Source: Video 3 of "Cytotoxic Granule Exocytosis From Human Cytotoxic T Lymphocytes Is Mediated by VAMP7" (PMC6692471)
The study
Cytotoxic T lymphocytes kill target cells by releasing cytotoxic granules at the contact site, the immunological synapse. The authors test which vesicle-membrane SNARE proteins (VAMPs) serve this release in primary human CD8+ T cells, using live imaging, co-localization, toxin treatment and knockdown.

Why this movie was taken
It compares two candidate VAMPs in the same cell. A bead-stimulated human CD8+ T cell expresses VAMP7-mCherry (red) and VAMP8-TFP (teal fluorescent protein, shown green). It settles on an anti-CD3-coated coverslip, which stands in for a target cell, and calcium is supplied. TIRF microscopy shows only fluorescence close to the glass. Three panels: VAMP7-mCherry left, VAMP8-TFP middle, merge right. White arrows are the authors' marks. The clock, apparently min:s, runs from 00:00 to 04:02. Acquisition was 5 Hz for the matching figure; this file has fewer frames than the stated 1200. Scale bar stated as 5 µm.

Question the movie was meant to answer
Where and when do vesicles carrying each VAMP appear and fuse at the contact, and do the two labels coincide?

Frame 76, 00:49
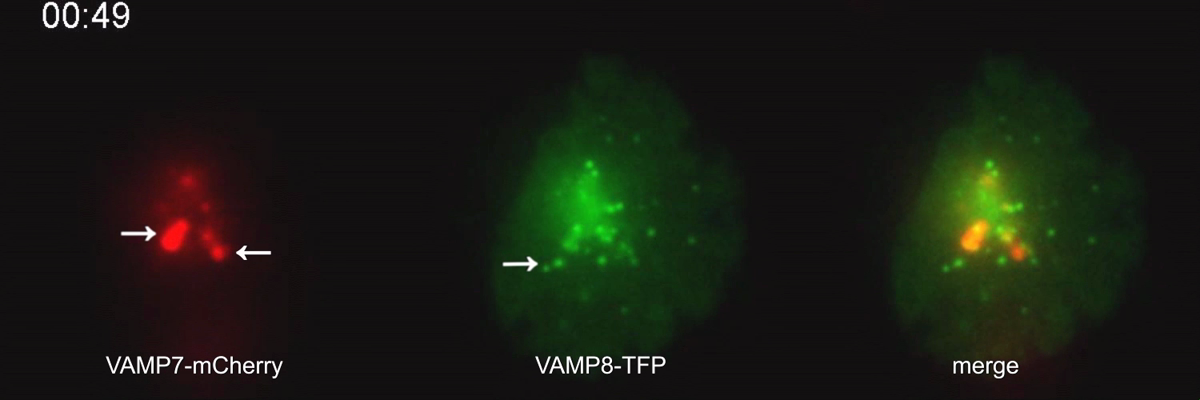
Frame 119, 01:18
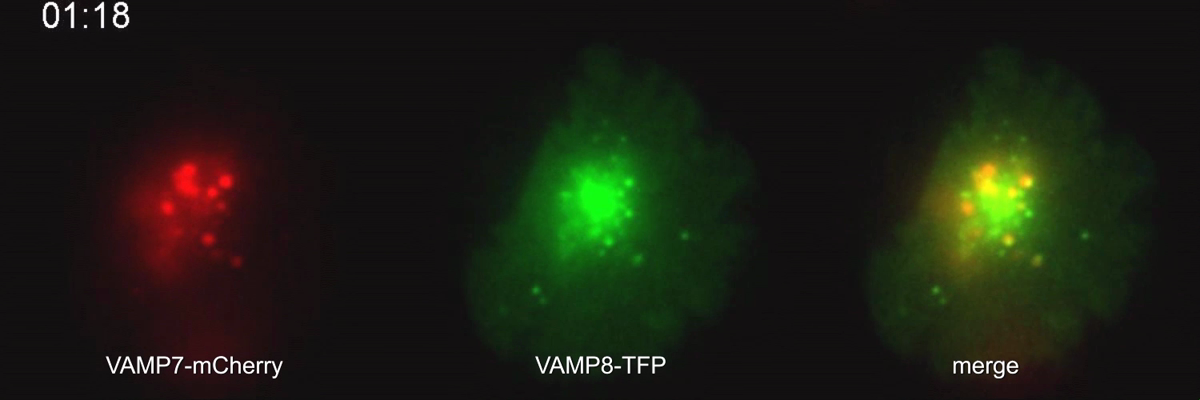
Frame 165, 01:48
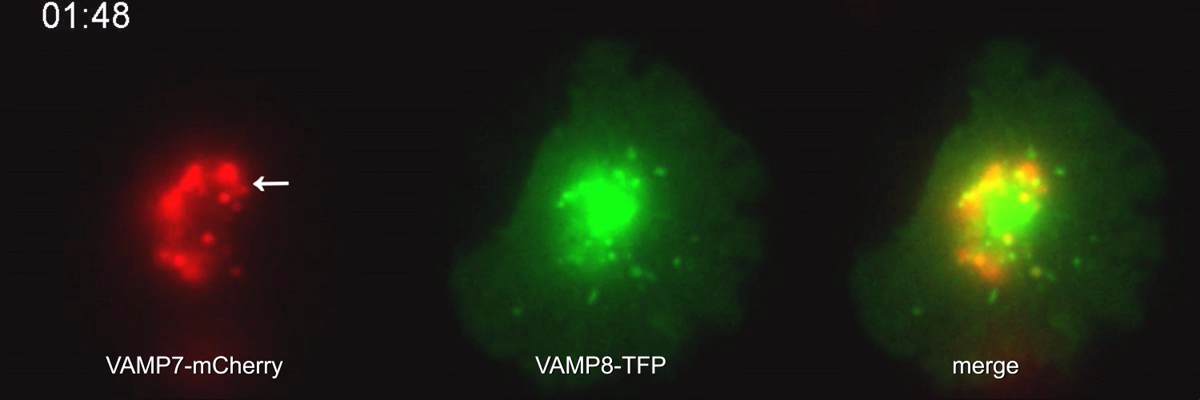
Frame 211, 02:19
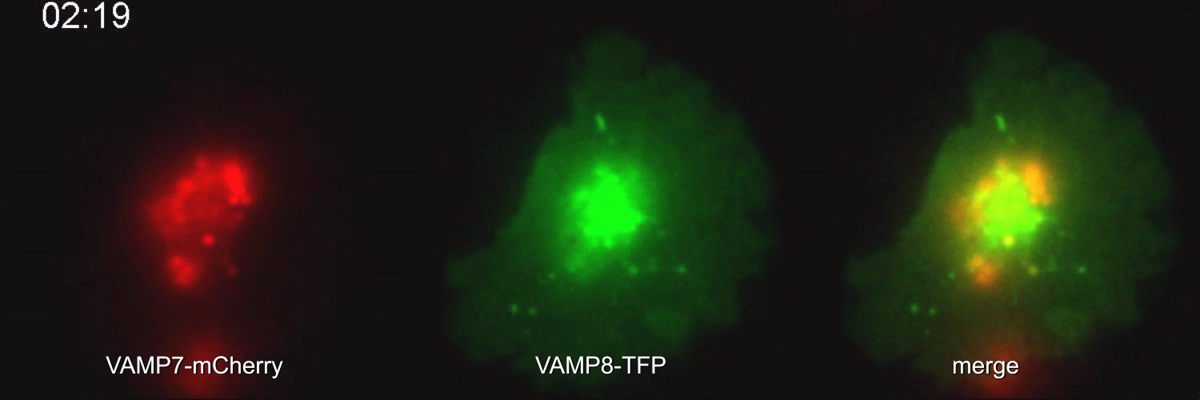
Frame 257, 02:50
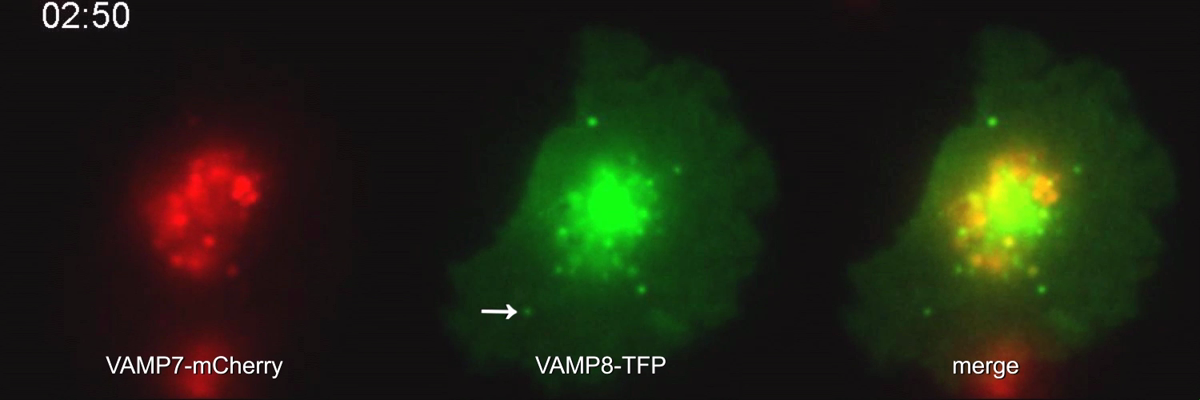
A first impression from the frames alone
The long-lived lower mixed punctum may be what is left of a VAMP7 organelle that seemed to fuse. Frames: the right-hand VAMP7 organelle dims at 00:49-00:51 with a short-lived halo and leaves a faint remnant beside the arrow (frame 84). By frame 94 a dim VAMP7 punctum lies a short way outward. From frame 105 it looks mixed rather than VAMP7-rich, and it then stays near one site to 04:02. The notes treat the loss and the tethered punctum as unrelated. Inference: if they are one object, the organelle may have lost only part of its VAMP7 (cavicapture, kiss-and-run or budding) and then stayed at the membrane while gaining VAMP8. That would be a partial release followed by recycling in place, not full collapse. mCherry bleaching, or a second carrier arriving beside the remnant, could also produce the label shift.

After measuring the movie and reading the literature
A small body outlives a vanishing granule
In one event in one killer T cell, a granule abruptly lost most of its VAMP7 signal, and a small VAMP7 body at its edge, probably already there a few seconds earlier, moved about 1.5 µm away, joined a small VAMP8 carrier and then sat almost still for three minutes.

The idea was that a small two-coloured spot below the core is what was left of a VAMP7 organelle that seemed to fuse at about 00:50, having kept part of its membrane and gained VAMP8 in place. I followed one event in one cell.

The deciding test, where the spot came from, leans against the idea. When the organelle's fitted profile is subtracted, a small red excess appears at its edge in frames 73-75, before the loss, within 2-4 pixels of where the body is seen in frame 78. It is absent in frames 58-69, although an injected spot of similar brightness is detected there. Saturation in frames 70-75 keeps this from being final. Two other VAMP7 losses that could be scored left no such body.

The rest of the observation holds. The organelle lost at least 80% of its VAMP7 signal in about 2 s while another large organelle stayed steady. The small VAMP7 body has a peak in every frame from 78 to 100, moves outward about 1.5 µm, and is the spot that then sits still to the end.

The label shift is also real from frame 90 on. A separate small VAMP8 spot, followed with a short gap, comes to coincide with the body by frame 97. VAMP8 rises about 1.5-fold while VAMP7 is nearly flat, so bleaching is not the cause. The two labels then step together, unlike a neighbouring VAMP7 spot. Before frame 86 an overlapping VAMP8 tubule hides whether the body already carried VAMP8.

So two bodies met: a VAMP7 body that outlived the organelle, and a VAMP8 carrier. I favour a side body present before the loss (about 60%) over a true remnant (about 30%). Fusion, partial cargo release, membrane merger and recycling are untested in this cell, which has no cargo or pH label.

Video 2 shows that VAMP7 can persist when cargo is lost: at two of two measured sites granzyme B drops and the VAMP7-pHuji spot remains, although cargo signal partly returns at one. The authors report this persistence. They show the present event in Fig. 4E up to the faint spot, do not follow it, and state virtually no VAMP7-VAMP8 co-localization.

Membrane puncta after lysosome fusion are known in fibroblasts, and long still dwelling of granules is known in these cells. What is left as new is one joining event, of uncertain origin.

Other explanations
1. Post-loss remnant of the organelle (30%): see above. Mirror asymmetry was already positive on that side in most of f62-75, which a tilted background may explain; after fitting it is about zero until f69.
2. Withdrawal of the organelle from the TIRF layer, leaving the side body (10-15%, overlaps either origin). For: weak halo, 0.67 s sampling. Against: local brightening just before the fall.
3. Transfer to the VAMP7 spot at (207,239), disc sum 3,500 (f74) to 11,400 (f76-77) to 7,400 (f78): the net gain is about 4,000 against about 24,000 lost, so minor at most.
4. mCherry bleaching: rejected, red nearly flat.
5. Red-to-green bleed: rejected as the whole cause, equally bright red had little green at f90-92.
6. Body vanished and a new mixed spot arrived: rejected for VAMP7 (peak in every frame 78-100); true for the VAMP8 part, which came on its own carrier.
7. Tethering of two bodies below TIRF resolution: not excluded.

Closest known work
PMC439782 (opened) is nearest: fusing fibroblast lysosomes keep CD63 or leave it in puncta near the fusion site, and most release contents only partly. Same: membrane puncta left at a fusion site. Differs: cell type, cargo measured, no second SNARE joining.
PMC3831147 (opened): review; NK granules fuse completely or incompletely, the latter proposed to help recycling. Its primary source PMC3257049 could not be opened.
PMC5241346 (opened): granule membrane is retrieved by endocytosis in CTLs; says recycling endosomes do not fuse with granules.
PMC11655906 (opened): clathrin-dependent retrieval of Synaptobrevin2 in mouse CTLs.
PMC4546685 (opened): lytic granules can sit nearly immobile in TIRF for tens of seconds, some for a whole recording, so a long still dwell alone is ordinary.
PMC6692471: source paper.
Left as new: one event of a VAMP7 body beside a vanishing organelle joining a VAMP8 carrier.

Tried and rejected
Bleaching, bleed-through, panel offset, duplicate frames. Shared drift, chance overlap, global intensity change. Side-body test with injected-spot control: came out against a pure remnant. Search for the same outcome at other VAMP7 losses: 0 of 2 scorable, 2 unscorable; the automatic list of 53 red drops was mostly spots that moved or merged in a crowded core and was not used as a count. An early VAMP7 spot (f8-40) already carried VAMP8 before it vanished, so a mixed spot is not a mark of recycling. First Video 2 coordinates were off target, re-measured; one unfused Video 2 control also dims late (VAMP7 120 to 72), so late brightness there is not stable.

